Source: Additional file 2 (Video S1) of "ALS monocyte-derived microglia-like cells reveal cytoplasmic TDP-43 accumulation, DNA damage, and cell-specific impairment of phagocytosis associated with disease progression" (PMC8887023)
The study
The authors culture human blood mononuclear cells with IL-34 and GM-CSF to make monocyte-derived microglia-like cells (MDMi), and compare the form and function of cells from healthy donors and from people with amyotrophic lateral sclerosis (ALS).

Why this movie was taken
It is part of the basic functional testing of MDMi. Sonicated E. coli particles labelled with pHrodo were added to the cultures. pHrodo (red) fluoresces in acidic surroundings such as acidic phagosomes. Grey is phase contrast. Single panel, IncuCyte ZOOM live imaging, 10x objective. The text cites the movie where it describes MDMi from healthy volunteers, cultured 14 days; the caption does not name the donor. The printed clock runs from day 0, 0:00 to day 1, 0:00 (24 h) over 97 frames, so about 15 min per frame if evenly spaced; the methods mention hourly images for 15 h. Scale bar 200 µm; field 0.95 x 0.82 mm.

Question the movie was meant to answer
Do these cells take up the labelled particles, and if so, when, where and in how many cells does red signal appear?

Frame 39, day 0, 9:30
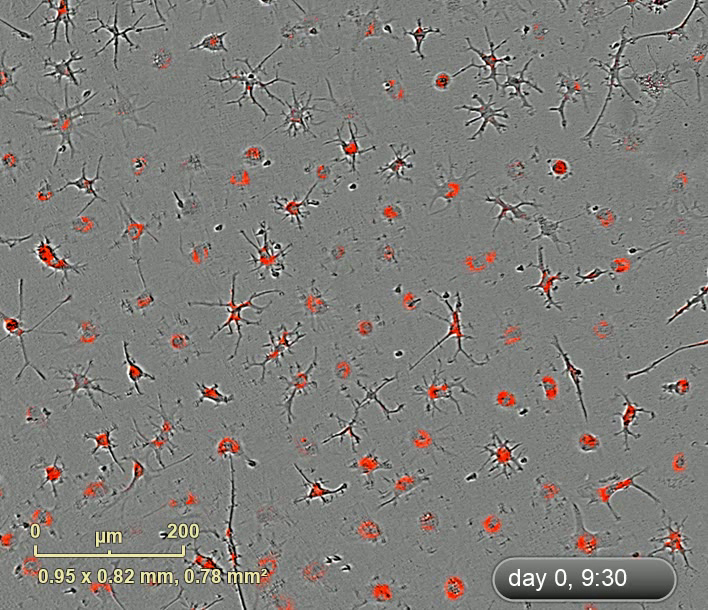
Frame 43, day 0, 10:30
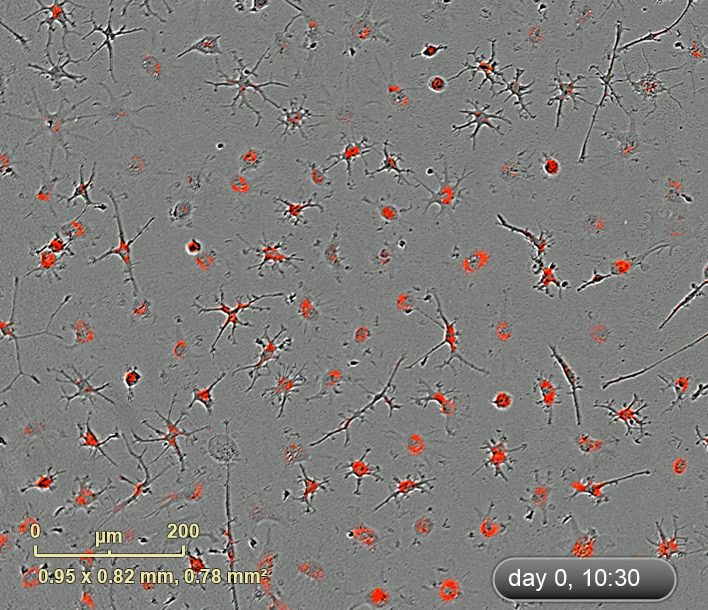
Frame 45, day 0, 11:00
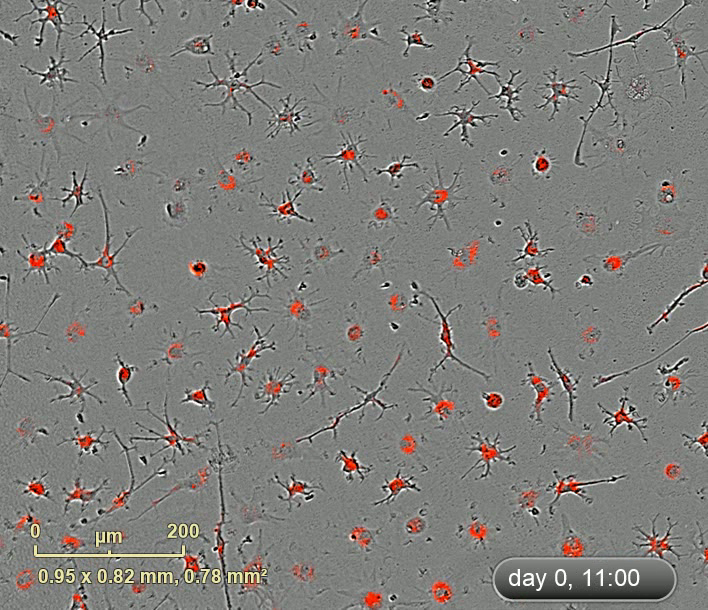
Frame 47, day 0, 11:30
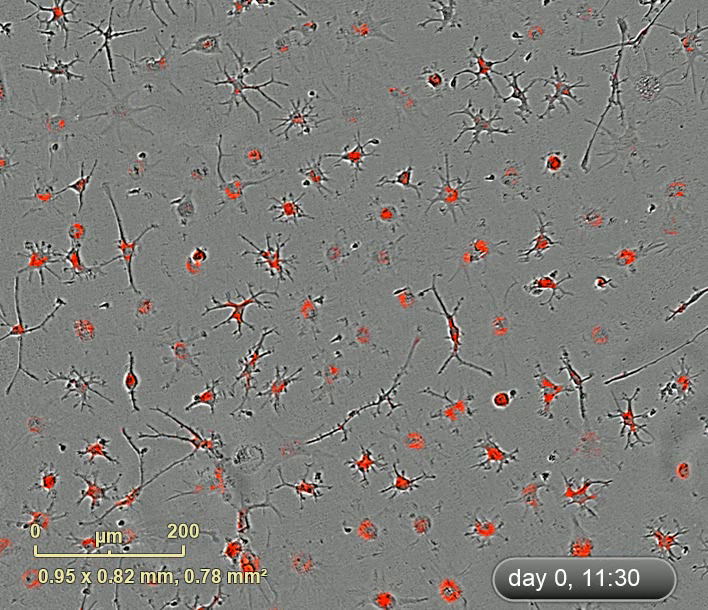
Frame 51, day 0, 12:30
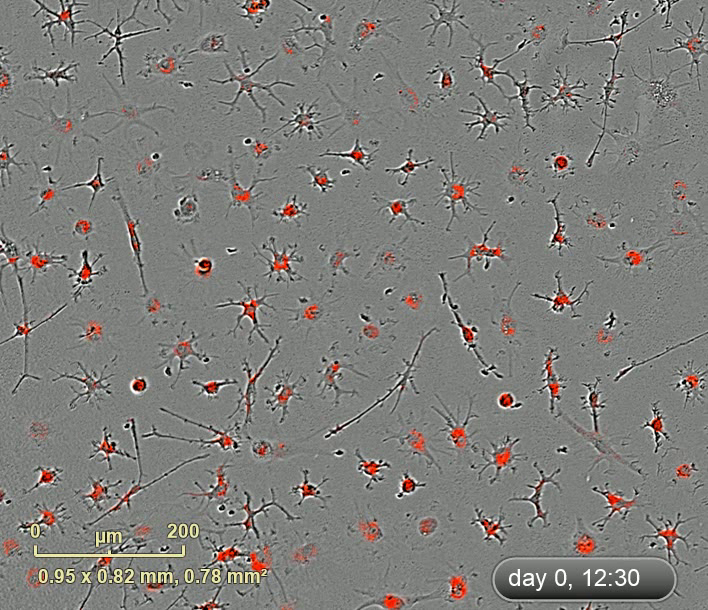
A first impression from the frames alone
Abrupt loss of nearly all pHrodo signal in single loaded cells, followed by granular remnants. Frames and notes: well-loaded cells go dark within one to three frames and become pale, granular or beaded, while neighbours keep their signal. At the bottom, the pair's combined signal afterwards matches the neighbour's earlier signal alone. Inference: lysosomal rupture or lytic death, such as pyroptosis, could abolish the acidity pHrodo needs. These cells would then be missing from an endpoint uptake measure despite having eaten well.

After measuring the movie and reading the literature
Loaded cells die dark; one corpse re-lights
Three immune cells loaded with red-glowing bacterial particles lost all visible glow within 15 to 45 minutes as they collapsed, and in one of the three the glow came back inside the remains about two hours later, beside a neighbouring cell that apparently took them over.

The tests that would prove death, rupture or pH change need a death dye and a pH-insensitive label. Neither is in this movie, and there is no second movie. What follows is three cells in one field.

Microglia-like cells swallow labelled bacterial fragments whose dye glows only in acid. The first reader noticed a few well-fed cells go dark. All three named cells do. One with a bright ring of particles was steady for an hour and then lost every measurable trace of red within 15 minutes, leaving a round, granular, thin-walled ghost. A star-shaped cell faded over about 45 minutes and collapsed. One of two linked cells retracted, bubbled and went dark over two frames, while its partner kept roughly its earlier amount. Focus, drift and display do not explain this.

The simplest reading is lytic death: compartments lose their acid, the dye switches off, the particles stay. That is inferred from shape. Pyroptosis is one possibility among several lytic deaths, and whether lysosomes fail first is unresolved.

The ring cell adds something the reader did not list. Its ghost stayed dark for seven frames and drifted towards a flat, weakly labelled cell. Red then rose inside the ghost, from 0 to 8,700 units in five frames, as a blob distinct from the flat cell's own, which held 1,000 to 2,100 and fell. By frame 54 a single blob of 13,600 lay between the two positions, about half of the lost red. This suggests the particles survived and were acidified again by a second eater, but the eater's boundary is not visible. It happened in one of three. The star's neighbour and the pair's survivor did not gain red. Gains of similar size occur elsewhere when cells walk or flatten; the four other sites I viewed were of that sort. A second red cell touches the blob from frame 55, so later amounts prove nothing about transfer.

The paper uses this movie to show uptake rising and plots averages; nothing I read or saw reports signal loss or death in this assay. Additional Figure 6 could be read only as a legend. The ring cell and pair member each held under 2% of the field's red, so the suggested endpoint bias is real in kind but small here.

The core is known: human macrophages dying from tuberculosis bacteria lose pHrodo abruptly, and others eat them (PMC5319838). What is left as new is one case of cargo lighting up again.

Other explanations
For the loss:
Focus loss or hiding under another cell: against, an in-focus ghost remains and field sharpness is steady; about 3%.
Expulsion of particles by a living cell: against, collapse of the body, and in the ring case red returns in the ghost; about 4%. For star and pair only the collapse argues against it.
Bleaching or display threshold: against, local, and zero or nearly so at threshold 15 in the ring case; about 1%. A slow whole-field decline (1.22M at f33 to 0.77M at f93) is separate.
Apoptosis then secondary necrosis: about 10%; possible for the pair's bubbling cell.
Neighbour-inflicted death: a process lay against the ring cell and the pair was linked; the star had no evident contact. Not excluded.
For the return (1 case):
Neighbour's own particles gathering: against, it held 1.0-2.1k, as a separate blob, while the ghost reached 8.7k.
A red cell walking in: against, by eye none enters before f54. A scan found 59 of 1,803 overlapping windows (3.3%) gaining over 5k red beyond all red within 45 px. Four other high-gain sites viewed were cells walking or shifting, flattening beside another cell, or at the overlay edge. So the gain size alone is not unique; the ghost location is.
Shape or focus changing apparent red: flattening can raise red (bottom row), but cannot easily produce a rise from zero after seven dark frames.
Fresh uptake of free particles, or recovery of a living cell: not excluded, about 20% together.

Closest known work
Nearest: PMC5319838 (Mahamed 2017, opened by passages). Human monocyte-derived macrophages with pHrodo-labelled M. tuberculosis: pHrodo falls rapidly to near background at DRAQ7-marked death (Fig. 6C-D, Video 6; 74 cells), and live macrophages internalise dead ones. Same: dark-out at death and corpse uptake. Different: live bacteria that kill the host, versus sonicated E. coli in microglia-like cells. Left as new: only the return of pHrodo in the remains (1 event), not reported in the passages read; their videos were not viewed.
PMC9538179 (opened by passages): Cryptococcus phagosomes acidify and then lose acidity, correlating with membrane damage.
PMC5012892 (opened by passages): pHrodo E. coli on IncuCyte in mouse macrophages for 24 h; population curves, no single-cell loss in the passages read.
Not opened, abstract or opening only: PMC9302974 (fungal transfer between macrophages), PMC9592609 (microglial debris uptake), PMC7210277 (pyroptosis and spread).

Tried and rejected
Automatic scans for abrupt loss: a check gave 13 candidates, of which only the ring cell was real by eye; the rest were cells leaving the window, overlay-edge cells or weak rings. The scans missed the star and the pair, so they give no death rate. About hourly viewing of all quadrants, f18-78, added no clear case; short events could be missed.
Is re-lighting general? No: the pair's survivor stays 17-22k, not 34k, and the left remnant regains at most about 1.4k. The star's neighbour goes from 17.7k to 13.8k (f43-54), so does not gain, and grey vesicles remain beside it to about f57.
The conserved-red scan does not single out the ring event by size; the four other sites viewed have ordinary causes, but not all 59 windows were viewed.
A vacuolated cell, f87-94, kept its red.
Withdrawn from the first version: "over half of what was lost" and "a tenth of that or less", both too strong.

